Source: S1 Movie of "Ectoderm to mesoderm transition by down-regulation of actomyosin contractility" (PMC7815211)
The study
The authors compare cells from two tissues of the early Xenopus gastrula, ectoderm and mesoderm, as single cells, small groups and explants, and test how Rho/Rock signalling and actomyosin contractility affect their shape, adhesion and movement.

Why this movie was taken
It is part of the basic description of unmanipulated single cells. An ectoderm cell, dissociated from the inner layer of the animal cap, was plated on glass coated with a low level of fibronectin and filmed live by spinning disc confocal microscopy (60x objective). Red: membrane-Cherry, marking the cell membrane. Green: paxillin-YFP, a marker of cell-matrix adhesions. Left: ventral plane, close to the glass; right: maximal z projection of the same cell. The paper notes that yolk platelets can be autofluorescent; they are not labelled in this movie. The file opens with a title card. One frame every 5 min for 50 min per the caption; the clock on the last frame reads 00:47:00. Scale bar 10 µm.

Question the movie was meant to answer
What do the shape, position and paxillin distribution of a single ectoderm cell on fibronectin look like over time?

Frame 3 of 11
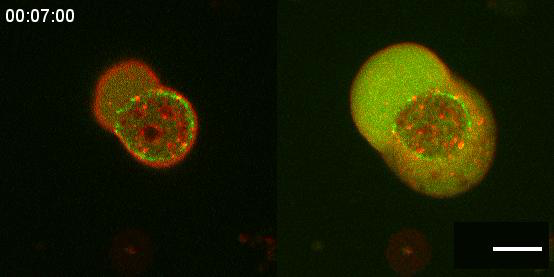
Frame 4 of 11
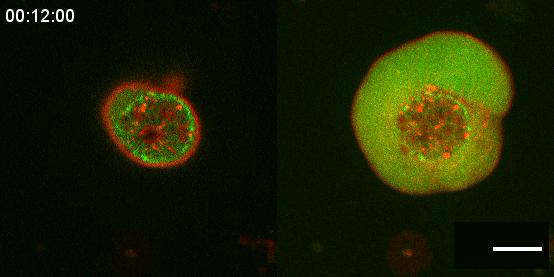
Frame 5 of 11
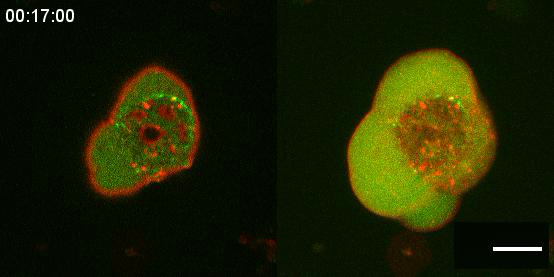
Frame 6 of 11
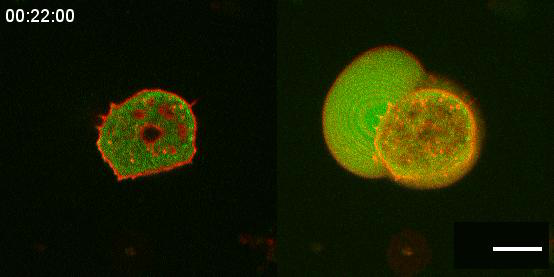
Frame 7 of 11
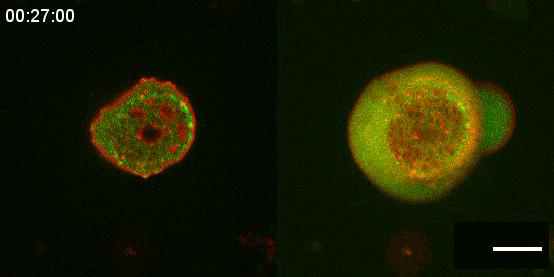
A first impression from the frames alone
A membrane-ringed pocket in the base stays put and becomes sharper while the cell reshapes around it. Seen: a paxillin-poor, membrane-Cherry-ringed hole about 4 µm across stays at almost the same place on the glass from 7 to 47 min. Debris beside the cell is equally still, so stage drift does not explain this. At 2-12 min it is a vague reddish patch; from 17 min it has a clear dark centre and a ring. Inference: the cell may have sealed its contact at the rim and trapped fluid beneath an unadhered patch of ventral membrane, which then bulged upward, as in soft vesicles settling on a surface. It could also be an anchored vacuole or yolk platelet, a membrane invagination, or the cell draped over a particle or fibronectin defect on the glass. The background does not mention it.

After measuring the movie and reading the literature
Fixed membrane hollows beneath frog embryo cells
Under one untreated frog embryo cell and two drug-treated samples, small membrane-ringed hollows hold their place while the cell changes shape, which fits patches of the cell's underside lifted off the glass, although no side view or dye test exists to prove it.

First, what is missing. No side view, dye or interference image passes through any hole, so neither its opening to the glass nor its fluid content is shown.

What is seen: one untreated ectoderm cell on fibronectin carries, in the middle of its underside, a hole about 4 µm wide that lacks paxillin and is ringed by membrane. It stays within about 2 to 3 px while the outline around it changes greatly. It is already present at 2 min, earlier than the first reader said, but smaller and with membrane signal across its centre; from 17 min its area is about 1.6 times larger and the centre dark. Early focus was slightly poorer and the darkening is not steady. Yet two neighbouring spots stayed filled, so 1 of 3 hollowed, which uniform refocusing would not predict.

Being fixed says little in a cell that is itself anchored. Two Rock-inhibited samples add more. In S3, 3 of 3 hollow spots kept their places to within 0.6 µm over the last four frames while a nucleus-like body travelled 17 µm over the last five. Filled spots became hollow in 3 of 5 spots tracked there and in 2 of 2 usable in S4; these were chosen by eye and are not rates, and in S3 their centres brightened again in some frames. In S4, once, a ringed hole appeared on glass just covered by the cell, its rim met the free edge, and it vanished when the edge withdrew. Mesoderm gave 0 of 1.

The best reading, at about 0.65, is ventral membrane arched off the glass: a low arch looks filled in the focal plane, a higher one looks like a ring. That is inference. A yolk platelet is unlikely because the core is dark in both channels. A transparent particle, a coating gap, or a vacuole anchored at the ventral cortex is not excluded for the first hole.

The first reader's specific mechanism, sealing at the paxillin rim, is untested and weakened: the inhibited cells hollow too, though the paper reports ring disassembly there. Fibroblasts form similar caps over leakily confined water (PMC4490354), but after an imposed osmotic change and for minutes. What remains new is a candidate case in frog ectoderm lasting tens of minutes; half-strength medium may be the osmotic step.

The paper prints the hole in Fig 1F and similar ones in Fig 2 without comment in the parts read. Several later figures stayed unopened. I score it as a new case of a known kind; relevance in the embryo is unknown.

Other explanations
1) Cell draped over a particle or coating gap (about 0.2). For: fixed position; in S4 frame 11 a faint membrane-channel signal (8, against 2-3 in frames 4-7) lies at the exposed site, which could be a remnant, haze or object. Against: at that one site nothing stood out in frames 4-7 before coverage. For the S1 hole the glass is never seen, so this rival is untested there. 
2) Closed vacuole or macropinosome held at the ventral cortex (about 0.12). For: membrane ring, dark lumen; animal-cap cells can take up 70 kDa dextran, low in untreated cells (PMC9293668). Against: fixed in the field while the nucleus-like body passes, and the single S4 edge event. A cortically anchored vacuole is not excluded for the S1 hole. 
3) Yolk platelet (<0.03 for the S1 hole): yolk is autofluorescent in this paper, the core is darkest in both channels. 
4) Focus, drift or deconvolution (<0.05 for existence; a real part of the early sharpening is possible). Debris moves at most about 2 px and neighbours change differently in the same frames; images are deconvolved.

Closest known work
PMC4490354 (opened by passages): VLDs in mouse fibroblasts are shallow caps at the cell-substrate interface, driven by water confined (leakily) under the cell after osmotic change; absent on water-permeable gels; larger with less adhesion; resorbed in minutes. Same: micron-sized, membrane-lined, at the ventral face. What is left as new: a candidate case in Xenopus gastrula ectoderm without deliberate osmotic shock or stretch, lasting about 20-45 min. The transfer to 0.5x MBSH may be an osmotic step (inference), which would shrink the novelty. 
PMC9293668 (opened by passages): Xenopus animal-cap culture, macropinocytosis and adhesions; the passages read describe no fixed ventral holes. 
PMC11542918 (abstract only): giant intracellular vacuole after actin disruption; different. Neuron VLD paper and PMC4374166 are cited in PMC4490354; not opened.

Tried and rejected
S3 debris registration failed after frame 3 in one region and was unavailable after frame 5 in the other. Local block-matching of S3 cytoplasm gave weak matches (0.34-0.78) and is not used. S4 holes P3-P5 tracked badly and are excluded; one S4 debris patch registered within about 1 px, the other failed. The detector also flags gaps and protrusions in S2 and S4, so tissues are not compared by its counts. S2's hole at (197,316) is fixed in frames 2-6 but has no membrane rim peak: 0 of 1. Four searches returned mostly irrelevant papers. Low-power bright-field and explant movies not opened.

